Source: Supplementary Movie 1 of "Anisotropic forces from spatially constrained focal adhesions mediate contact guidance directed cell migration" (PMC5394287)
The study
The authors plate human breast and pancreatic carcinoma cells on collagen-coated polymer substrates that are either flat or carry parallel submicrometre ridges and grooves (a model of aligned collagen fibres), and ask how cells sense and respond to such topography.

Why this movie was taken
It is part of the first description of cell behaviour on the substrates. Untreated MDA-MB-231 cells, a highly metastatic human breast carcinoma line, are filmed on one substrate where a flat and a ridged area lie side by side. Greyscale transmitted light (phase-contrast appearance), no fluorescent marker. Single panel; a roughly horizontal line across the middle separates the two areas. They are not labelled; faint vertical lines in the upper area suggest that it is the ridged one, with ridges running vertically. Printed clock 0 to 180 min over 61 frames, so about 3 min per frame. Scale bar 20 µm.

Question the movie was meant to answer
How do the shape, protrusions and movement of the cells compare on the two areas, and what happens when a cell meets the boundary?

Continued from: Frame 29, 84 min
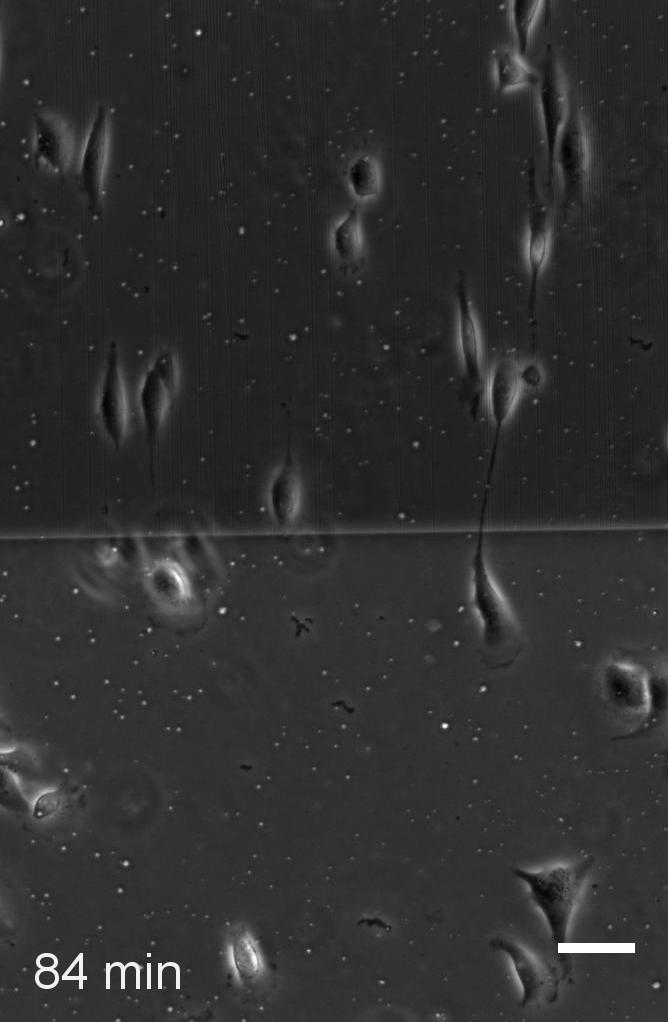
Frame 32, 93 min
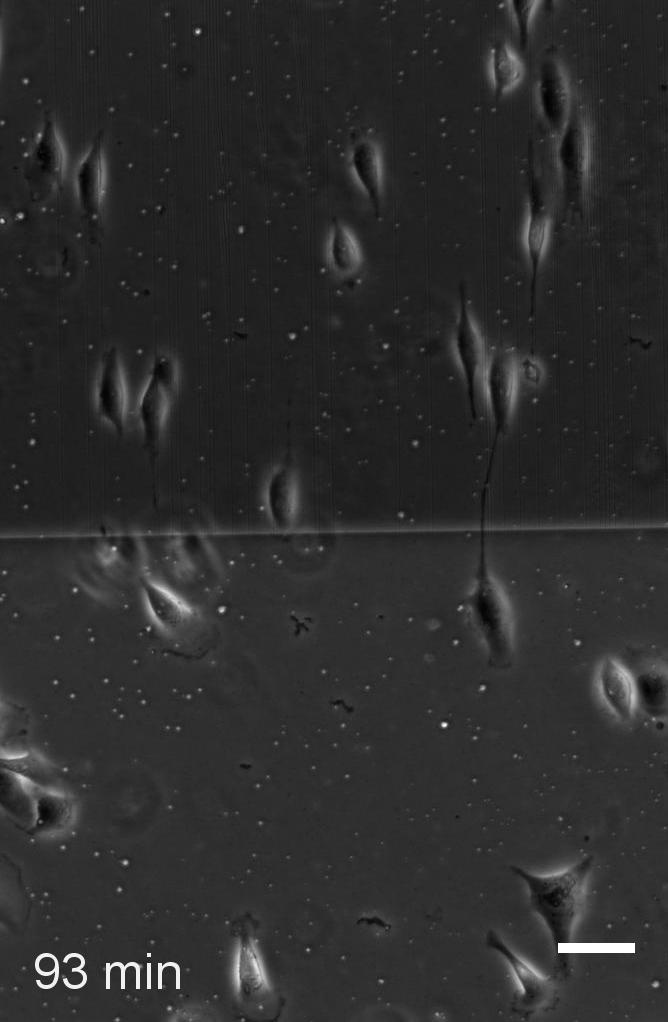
The cell that crossed on the left has now built a clear front and rear on the flat surface. Compact at 84 min, it stretches into a teardrop by 93 min, with a narrowed rear toward the boundary and a ruffled lamella that advances about 8 µm away from it, oblique to the ridges. Renewed Arp2/3-driven protrusion with rear contraction probably underlies this. The bottom-right cell similarly turns its crescent into a front and narrow tail.

On the ridges, the right upper-left spindle loses about 12 µm of its upper end by 87 min and respreads along its axis. Its polygonal neighbour begins to lengthen along the ridges again but keeps a ragged lamella on one side, so it has not yet recovered a spindle shape. The central pair's upper cell also elongates.

At the right boundary, the cell loses its fan and its front stalls while its rear shortens into the body, lengthening the strand. A bend in the strand suggests a local attachment along its length. The body of the boundary spindle still does not cross.

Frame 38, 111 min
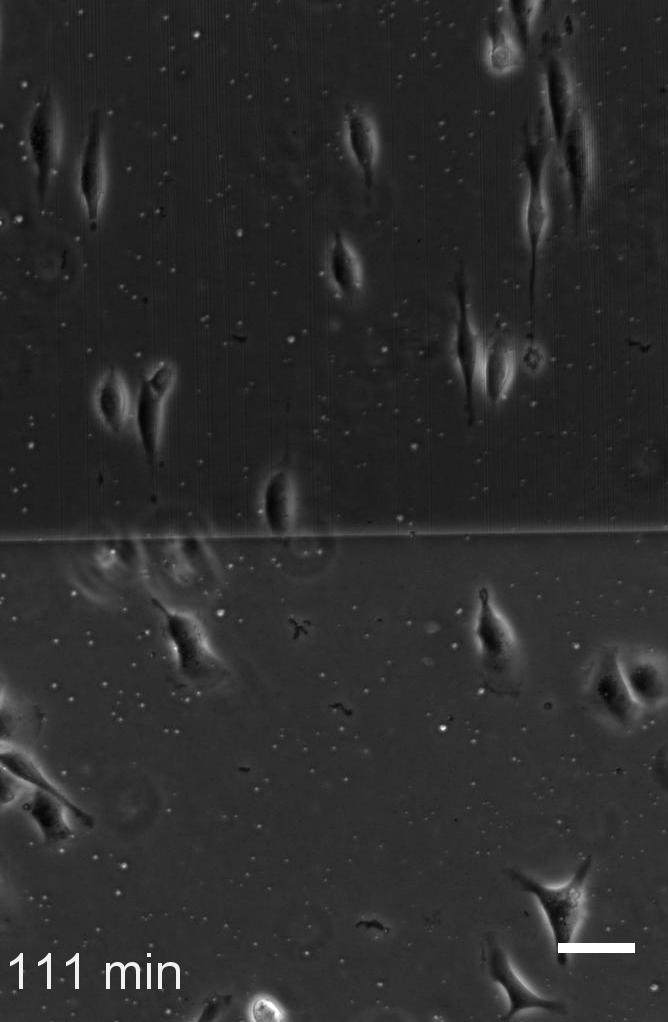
The right-hand boundary cell breaks free of its neighbour and completes its crossing. The strand straightens by 99 min as its local attachment lets go, then detaches from the ridge-side cell by 102 min. It shortens into the flat-side cell, leaving a stub of about 5 µm by 111 min. Most of the strand was therefore probably this cell's own tail. The stalled front respreads as a thin lamella and gains about 7 µm, but some 4 µm of this comes by 99 min, while the strand still holds, so final release did not restart the front. The body then gains about 5 µm in the 9 min after detachment, compatible with a drag on the rear. The former neighbour becomes compact.

The cell that crossed on the left advances its lamella about 10 µm by 105 min while its tail stretches. The lamella then partly withdraws, and by 111 min the tail shortens and the body flattens, probably as rear adhesions release. A left-edge flat-area cell becomes a long spindle oblique to the ridges, so elongation alone does not require topography.

On the ridges, the polygonal upper-left cell is a spindle again by 102 min, so its departure from the axis was transient. The upper cell of the central pair rounds by 102 min, then regrows along its axis. The body of the boundary spindle still does not cross.

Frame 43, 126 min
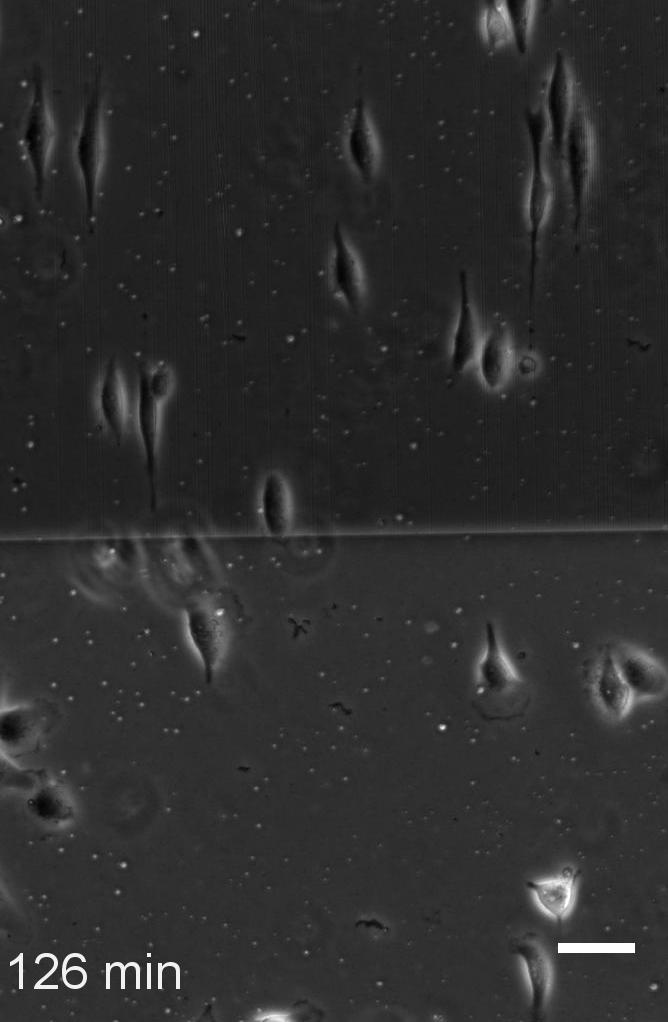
Freed of its tether, the right-hand boundary cell now migrates persistently across the flat area. Its knobbed tail stub smooths into a taper, its lamella fans into a ruffled crescent, and front and rear advance about 7 and 9 µm in 15 min. The body now moves at about 0.45 µm/min, roughly twice its pace while the strand held, which suggests that the tail had mainly been dragging on the rear and that Arp2/3-driven protrusion and rear retraction are coupled again.

The cell that crossed on the left instead reverses. Its boundary-facing tail is gone by 114 min, its former front narrows into a tail, and by 126 min it ruffles toward the boundary. The left-edge spindle contracts by 117 min, so its elongation was transient. The three-armed cell near the scale bar draws in its arms, becoming compact and bright; contraction or early mitotic rounding could explain this.

On the ridges, the spindle right of the central pair loses roughly 10 µm of its lower tail, fastest from 117 to 120 min, while the upper-left cells lengthen along the axis. The boundary spindle stays compact, its body still on the ridges.

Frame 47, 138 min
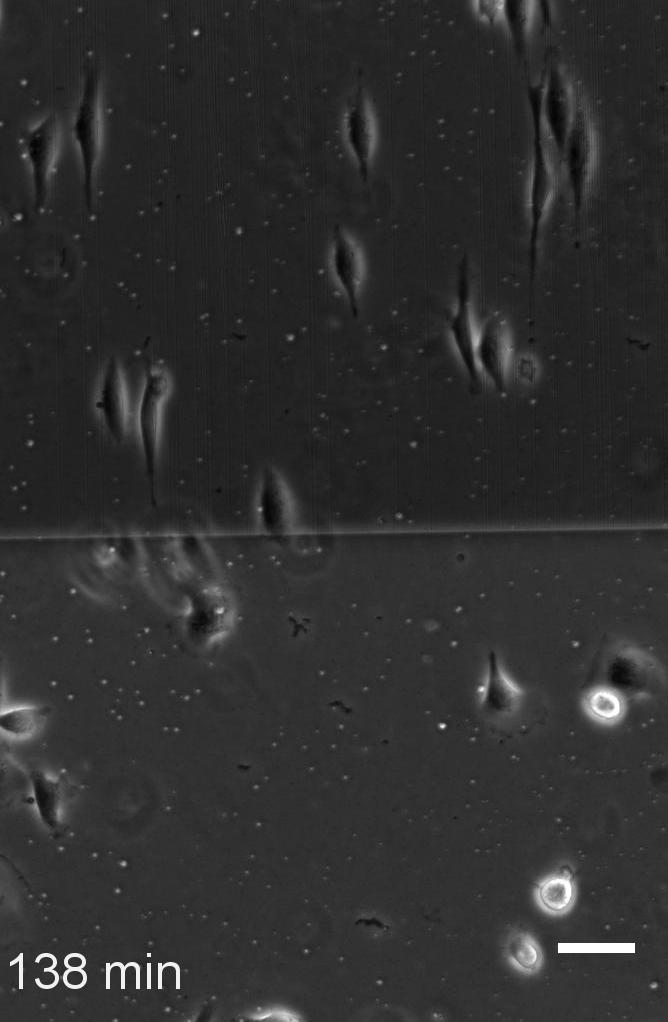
Contraction now rounds up three cells on the flat area at different speeds. One of the touching pair at the right edge collapses from a spread shape into a bright, smooth body about 10 µm wide between 129 and 132 min, then stays round. A ragged rim remains where it lay, so that lamella probably belonged partly to its neighbour. The three-armed cell loses its arms gradually, and the cell below draws in its tail, mostly by 135 min. Rapid adhesion release under myosin II tension suits the collapse; early mitosis remains possible, since in HeLa cells both kinds of rounding use actomyosin and look alike (PMC10165398), but no division is visible.

The right-hand boundary cell keeps migrating, with its tail tip and body advancing about 8 and 6 µm while its lamella turns sideways. The cell that crossed on the left drops its tail by 135 min and becomes compact, shifting slightly toward the boundary.

On the ridges, the left upper-left spindle pulls in its upper end by about 12 µm and extends below, while the forked cell advances its upper front about 7 µm and its lower process thins and shortens, another axial step. The boundary spindle tapers upward, and its lower edge now begins to cover the boundary line while its body stays on the ridges.

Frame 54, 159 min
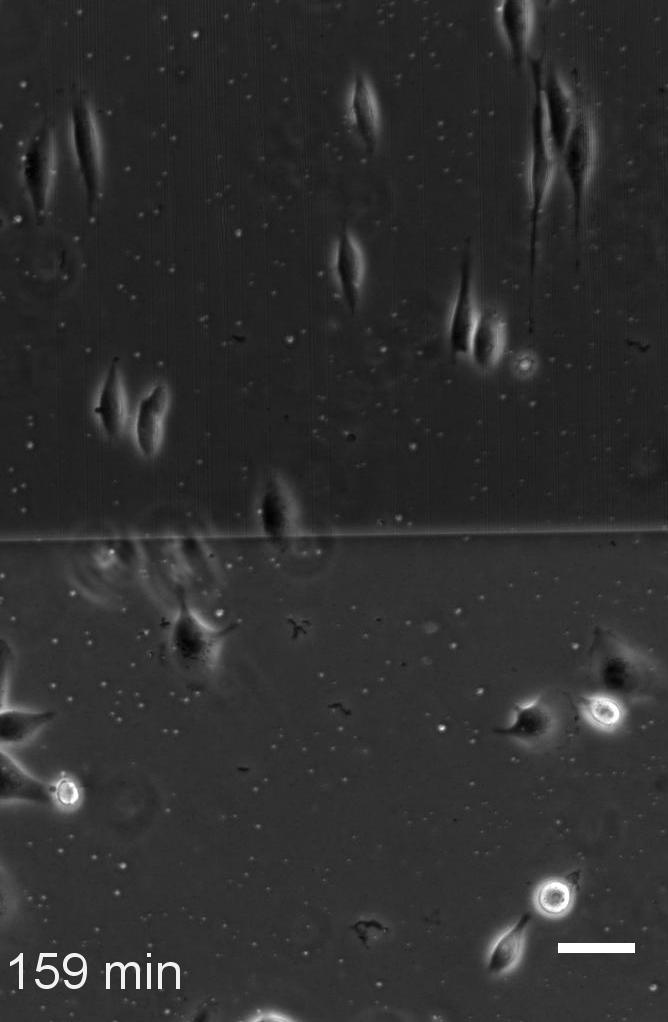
Both carcinoma cells that crossed the boundary repolarise on the flat area. The left one's turn toward the boundary was brief: by 150 min it has a lamella facing away and a tapered tail behind, with a second side process. The right one advances about 12 µm while its front swings roughly 90° to run along the boundary, showing that persistence here does not fix direction.

A crescent-fronted cell at the left edge collapses between 153 and 156 min into a bright rounded body, probably through myosin-driven contraction as adhesions release. The cell below the three-armed one respreads into a teardrop, making mitosis unlikely there. The three-armed cell stays smooth and round without dividing, so mitosis remains possible.

On the ridges, the right upper-left spindle loses about 13 µm of its upper end within 3 min, then regrows it partly. The upper central cell drops its lower tail between 144 and 150 min and re-elongates along the axis. A ridge cell left of the boundary spindle, whose lower process ended about 6 µm short of the boundary, draws it back by about 15 µm without crossing. The boundary spindle keeps its lower edge on the boundary line, but its body does not cross.

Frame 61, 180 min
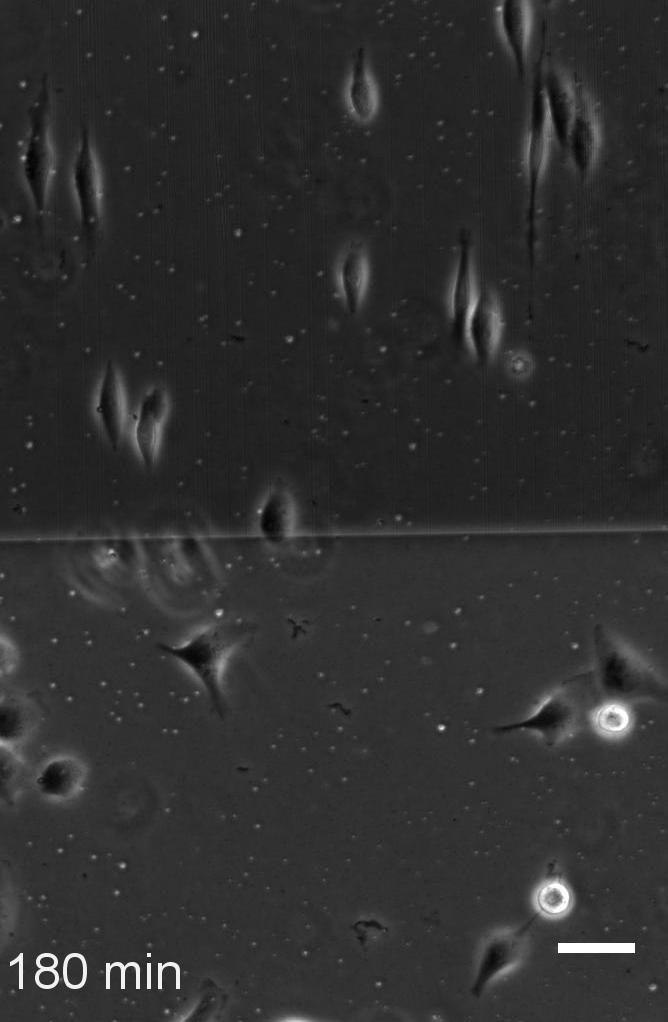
Over the final 21 minutes, the left-hand cell that crossed repolarises again on the flat area. It withdraws its lamella and boundary-facing tail and is compact by 168 min. By 180 min it has pointed processes on two other sides and a thin lamella facing obliquely toward the boundary. The right-hand one keeps its tail tip fixed while its body advances about 5 µm and a thin process reaches its right-edge neighbour, so rear adhesions probably still hold.

The left-edge cell that collapsed respreads from 165 min, making contraction likelier than mitosis. Two other rounded cells persist without dividing and remain unresolved. The teardrop cell beside one moves away, drawing their link into a thin strand.

On the ridges, the upper-left neighbours move along the same axis differently: one extends upward about 12 µm, while the other withdraws its upper end and shifts downward by a similar distance. An upper-right cell loses about 20 µm of its lower process. The boundary spindle ends shorter, with its lower edge about 2 µm beyond the boundary and the rest of its body still on the ridges, so in this movie reaching the edge does not by itself lead to crossing, and ridges guide axis more than direction.

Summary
MDA-MB-231 cells move by extending actin-rich fronts, holding on through rear adhesions, then releasing them, probably under myosin II tension. This cycle ran on both areas, but the surface appeared to limit where new fronts formed. On the presumed ridges, spindles were already aligned at 0 min and repeatedly retracted and regrew along one axis, often reversing end; two neighbours even slid past each other in opposite directions (63–72 min). Rear release could be abrupt: one cell lost a roughly 45 µm process between 60 and 63 min. On the flat area, cells fanned, rounded, grew several arms and rebuilt fronts on any side within minutes.

Two boundary cells moved onto the flat area. The left one withdrew its last tail by about 42 min, spread by 45 min and then repolarised repeatedly. The right one, with its lamella already on the flat side, stayed linked to a ridge-side cell until about 102 min, then moved its body about twice as fast before turning. A spindle lying against the boundary from about 45 min had only its lower edge, about 2 µm, beyond it at 180 min. A fourth cell, whose tip touched the boundary, pulled it back by about 12 µm between 9 and 12 min.

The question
The movie answers this partly. Shape and protrusion differ clearly: ridge cells are mostly narrow and axial, whereas flat-area cells are broad, multipolar or rounded without a shared axis (0, 57, 111 and 180 min). Ridge cells step both ways along the axis, while flat-area cells turn freely. In rough outline tracking, 3-min shifts on the ridges were over twice as large along the ridges as across them, and closer to even on the flat area; few flat cells and touching outlines make this approximate, and persistence cannot be compared. At the boundary, cells may cross and lose ridge alignment (left cell, 45–57 min; right cell, 57–111 min), stay (boundary spindle, 45–180 min) or withdraw along the ridges (9–12 min). No cell is seen entering the ridges from the flat area, encounters are few, blur hides part of the left crossing, and the identity of the areas is inferred.

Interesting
1. A strand links the right boundary cell to its ridge-side neighbour. The body moves at about 0.2 µm/min while it holds and about 0.5 µm/min after release, but the front changes much less (about 0.3 to 0.4 µm/min) and recovered from its one stall before release (93–99 min). The strand may therefore drag on the rear more than on protrusion; moderately sure, from one cell. Cutting it with a laser should speed the body before the front, and mosaic membrane labels would show who owns it.

2. The boundary spindle stays for over two hours where others cross. Ridge adhesions might hold it, or a step or coating difference at the edge might block it; low confidence. Paxillin imaging, surface profiling and many tracked encounters in both directions could separate these.

3. Two flat-area cells are smooth and round at 180 min, one since about 132 min, without visible division. Mitotic rounding or sustained contraction with adhesion loss could explain this, and both use actomyosin (PMC10165398); unresolved, and dying cells are not excluded. Longer imaging with a histone marker and a death dye would tell, and counts on both areas would show whether ridges influence rounding.

